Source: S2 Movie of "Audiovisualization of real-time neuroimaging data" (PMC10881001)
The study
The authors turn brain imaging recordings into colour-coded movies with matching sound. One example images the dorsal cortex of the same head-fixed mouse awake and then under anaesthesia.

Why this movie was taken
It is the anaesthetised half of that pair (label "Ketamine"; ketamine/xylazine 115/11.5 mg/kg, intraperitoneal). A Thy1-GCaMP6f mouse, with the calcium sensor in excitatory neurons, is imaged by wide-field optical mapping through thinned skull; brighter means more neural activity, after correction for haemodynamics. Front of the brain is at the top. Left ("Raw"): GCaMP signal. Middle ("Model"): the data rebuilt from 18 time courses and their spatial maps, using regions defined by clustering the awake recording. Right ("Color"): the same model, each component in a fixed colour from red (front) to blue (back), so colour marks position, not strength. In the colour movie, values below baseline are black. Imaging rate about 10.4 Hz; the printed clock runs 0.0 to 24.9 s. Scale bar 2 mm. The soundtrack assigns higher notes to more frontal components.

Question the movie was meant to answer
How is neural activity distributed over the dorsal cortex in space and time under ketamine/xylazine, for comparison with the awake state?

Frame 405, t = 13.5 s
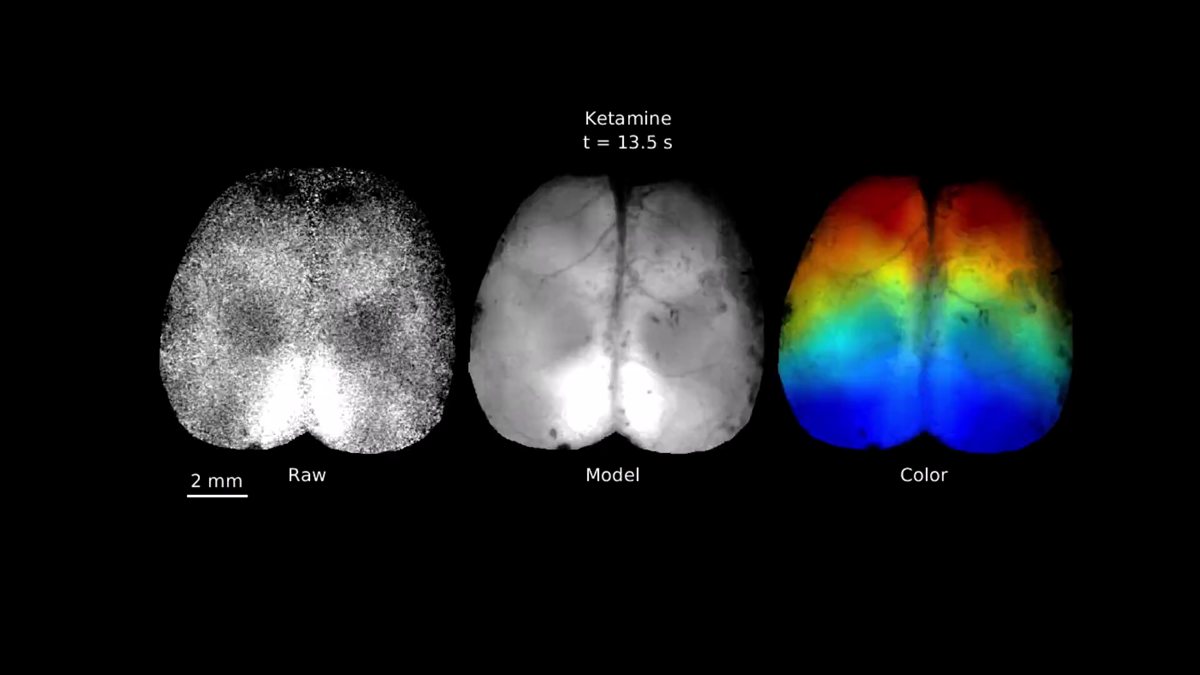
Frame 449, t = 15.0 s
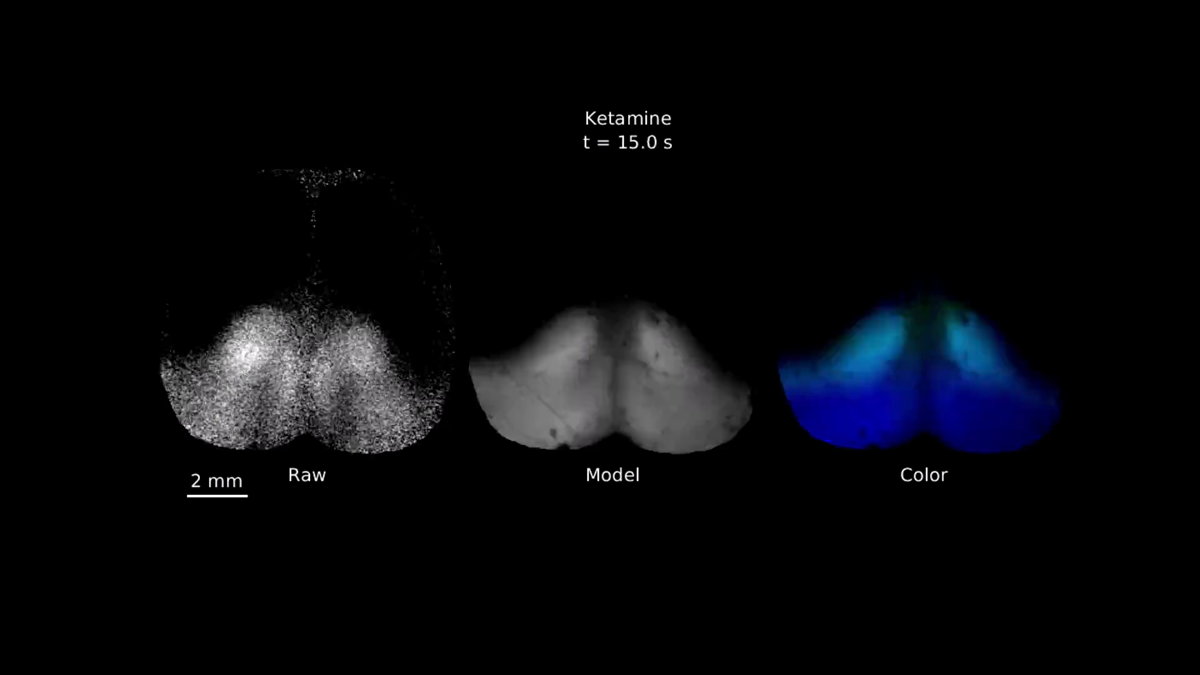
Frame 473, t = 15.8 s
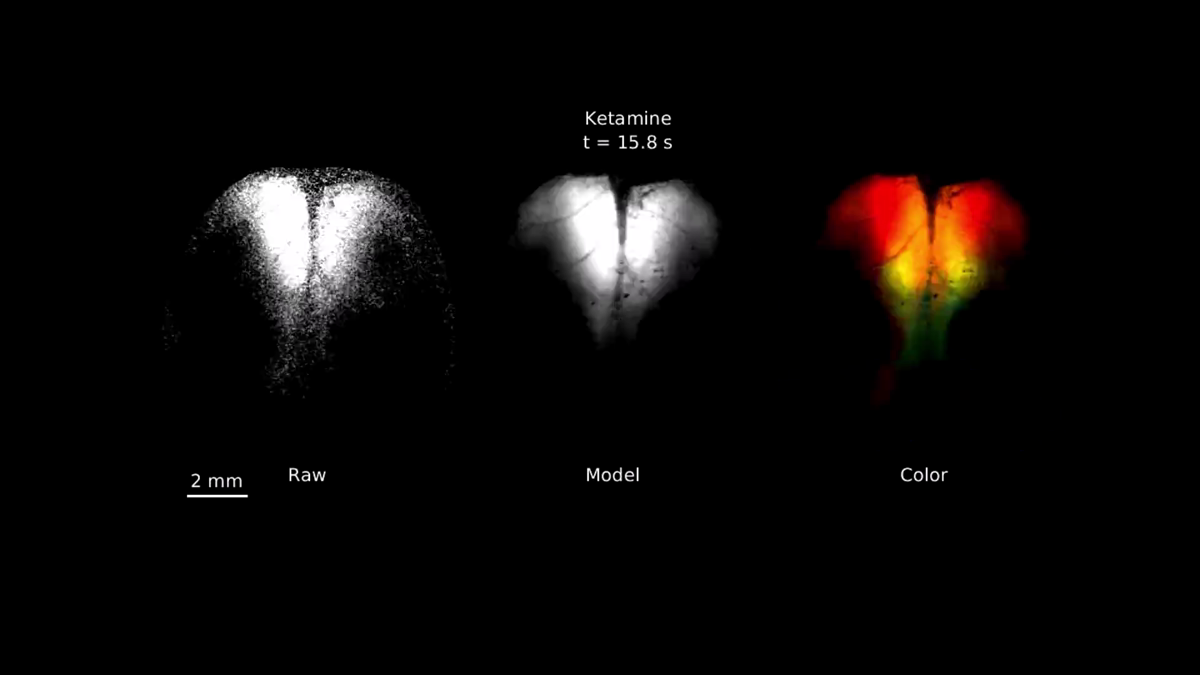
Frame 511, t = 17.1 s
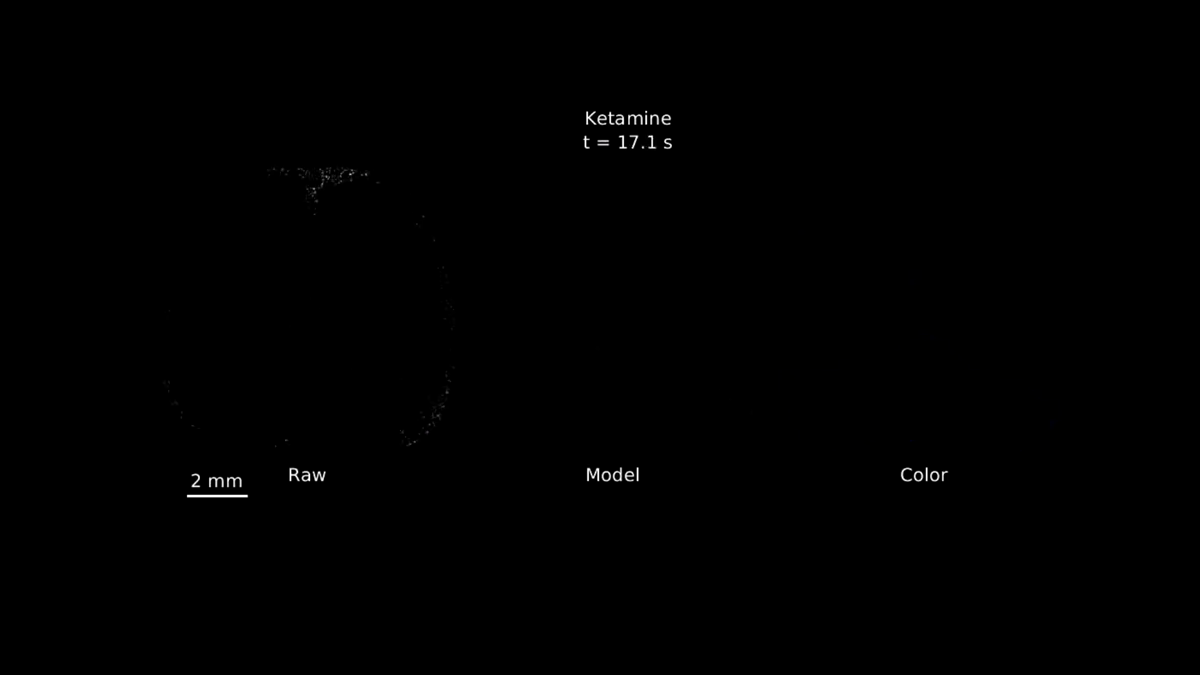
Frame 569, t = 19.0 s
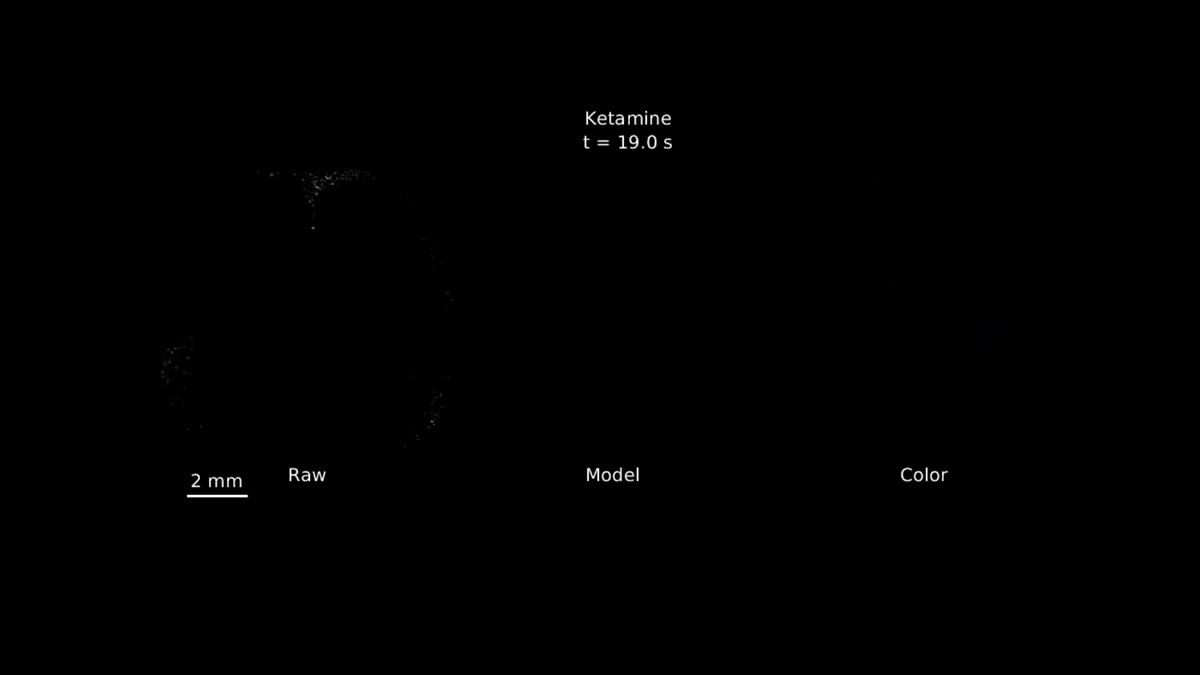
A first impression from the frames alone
Possible re-entrant loop: a front-to-back wave turns laterally and restarts the next wave anterolaterally. Seen: several early anterolateral starts follow a bridging stage rather than uniform silence. The back was active at 13.0 s, paired somatosensory–parietal patches remained at 13.1 s, and frontal cortex restarted away from the midline at 13.2 s. Parietal and anterolateral signal at 20.0 s preceded the anterolateral start at 20.2 s. Parietal patches at 21.9 s preceded the start at 22.1 s. Sensorimotor and parietal patches at 23.1 s preceded the start at 23.3 s, which was larger on the side with the stronger patch. Inference: activity may travel frontomedial to posterior to parietal to anterolateral and re-enter as a second wave, so the short–long pairs would be one circulating event rather than two independent Up states. Against it: the 24.5 s start followed a blank sample at 24.3 s, and the 15.2 s start after parietal patches was frontomedial. At about 10 Hz the return leg is barely sampled.

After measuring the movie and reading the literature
Anaesthetised brain waves may loop and restart sideways
In one minute from one ketamine/xylazine-anaesthetised mouse, 23 of 78 front-to-back waves of cortical activity were followed within about half a second by an extra wave starting at both front-outer edges; in 13 of those 23 the side of the brain was still active just before, which could mean the wave curved round and restarted itself, though this is not proven.

Three tests would establish a looping wave. Fast imaging of a continuous front cannot be done from this movie. Silencing parietal cortex cannot be done. Whether the brighter side of the late patch predicts the brighter side of the restart was tested and failed (p=0.23, n=13). The loop is therefore an inference.

What is seen is firm. Under ketamine/xylazine, slow waves normally begin at the front near the midline and run backward. In 23 of 78 waves an extra start broke out at the front-outer edge of both hemispheres 0.27-0.53 s later. The reader's examples are real in Raw, and so are the reader's two counterexamples. The file continues to 60 s, and the unseen part shows the same pattern.

Lateral somatosensory cortex was lit in the frame before 13 of 23 such starts, against 2 of 78 frontomedial starts. The whole order, back to lateral to anterolateral to frontomedial, was sampled in 10 of 23. Late lateral activity predicted a later restart (AUC 0.78 far-lateral, 0.73 somatosensory); elapsed time did not (0.46). The prediction survived shuffling within equal elapsed time and changes of threshold. The next frontomedial start moved from 0.53 to 1.07 s, which either a loop or ordinary refractoriness would give.

Much speaks against a loop. Ten of 23 restarts had no somatosensory signal one sample before, and 7 of 18 strongly bridged waves did not restart. The peak lay part-way along the path on both sides in only 3 of 23. Somatosensory signal exceeded retrosplenial at the bridge in only 4 of 23, and only the far-lateral region clearly beat posterior signal as a predictor. Two overlapping Up states with different start sites remain almost as likely. A thalamic driver is untested. Decoded sampling is 7.5 Hz, and the display clips and saturates.

The claim covers one mouse for one minute. No second ketamine movie exists; the awake movie is a weak control because the onset rule also fires there.

The authors note that some waves 'retrace forwards or originate in peripheral components'. Fig 2, S1 Appendix, S1 Fig and S1 File add no analysis of this. The nearest opened paper, PMC8055070, reports reversals between successive waves under barbiturate; PMC10011502 reports several wave directions under ketamine/xylazine. What remains new is the ordered pairing and its prediction by late lateral activity: a new case of a known kind.

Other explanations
1. Two Up states with different start sites, the second premature, overlapping the tail of the first (about 38%). For: no S1 signal before 10/23 AL starts, jumps in position, no side prediction, S1 over retrosplenial in only 4/23, slow GCaMP6f decay. The delayed next frontomedial wave (1.07 against 0.53 s) is equally expected from ordinary refractoriness. Against: lateral residual predicts restarts within equal elapsed time, retrosplenial residual does not.

2. A shared thalamic or other deep driver activating parietal then anterolateral cortex (about 15%). For: strong bilateral symmetry. Untested; surface imaging only.

3. Sampling or display artefact creating the apparent order (about 7%). For: 7.5 Hz decoded sampling of 0.1-0.2 s events, clipping below baseline, saturation. Against: it is in Raw as well as the model, recurs over 60 s and survives threshold changes. A haemodynamic residue is too slow (inference).

Pure elapsed time: AUC 0.46, not supported.

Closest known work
Nearest opened: PMC8055070 (passages). 150 Hz voltage imaging, both hemispheres, five mice under pentobarbital: front-back waves in both directions, with sources and sinks between successive waves that can reverse direction. Same: how one wave ends is related to the direction of the next. Differs: drug and method, and no repeated frontomedial-posterior-parietal-anterolateral order in the passages read.

PMC10011502 (passages): ketamine/xylazine GCaMP6f, right hemisphere, three propagation modes per mouse, mostly front-to-back, some back-to-front. Same: drug, indicator, several modes. Differs: waves classified singly, not chained, in the passages read.

PMC7189682 (passages): ketamine Thy1-GCaMP6f slow-wave origins and speeds at 25 Hz; no chaining in the passages read.
PMC5401891 (opening passages): conserved slow-wave motifs under barbiturate.
PMC10015011 (passages): names planar, spiral, source/sink and saddle waves.

Not opened: Huang 2010, 'Spiral wave dynamics in neocortex', PMC4433058 (unavailable); a lead for rotating waves. Recalled brain-wide spiral-wave work in mouse was not found.

Left as new: the specific ordered pairing under ketamine/xylazine (10/23 restarts) and that lateral residual predicts the restart. Neither was found in what I read; coverage is limited.

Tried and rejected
Side prediction: rho 0.36, p=0.23, n=13.
First wave sparing anterolateral cortex as the cause: AUC 0.44, p=0.44; first-wave frontal peak 0.54, posterior peak 0.50.
Lateral-specific signal: S1 minus retrosplenial AUC 0.54; bootstrap S1-RSP and PAR-RSP include zero, only LAT-RSP excludes it (0.18, CI 0.05-0.32). Posterior lit: LAT 0.74, S1 0.72; posterior dark: LAT 0.76 (p=0.03), S1 0.64 (p=0.25).
AL residual itself also predicts (AUC 0.77), so some of the lateral effect may be an AL start already under way.
Whole order with S1 above retrosplenial: only 4/23.
Non-restarting waves with S1>20 when the front went dark: 10/55, >40 in 7/55.
One looser threshold set weakened the prediction (far-lateral 0.69, p=0.0125; S1 0.67, p=0.016).
Early event lists mixed in lateral spread of ongoing waves (41.47, 51.20, 55.33 s), so I scored wave by wave.
Awake control: the AL-led rule also fires there (62 AL-led, 16 frontomedial-led, 15 of each within five frames in that order), so the rule is not specific; S1-AL correlation is weaker (0.30 against 0.68).
Not run: optical flow or phase singularities, because a cycle holds only two to four samples; fast imaging and silencing cannot be done here.

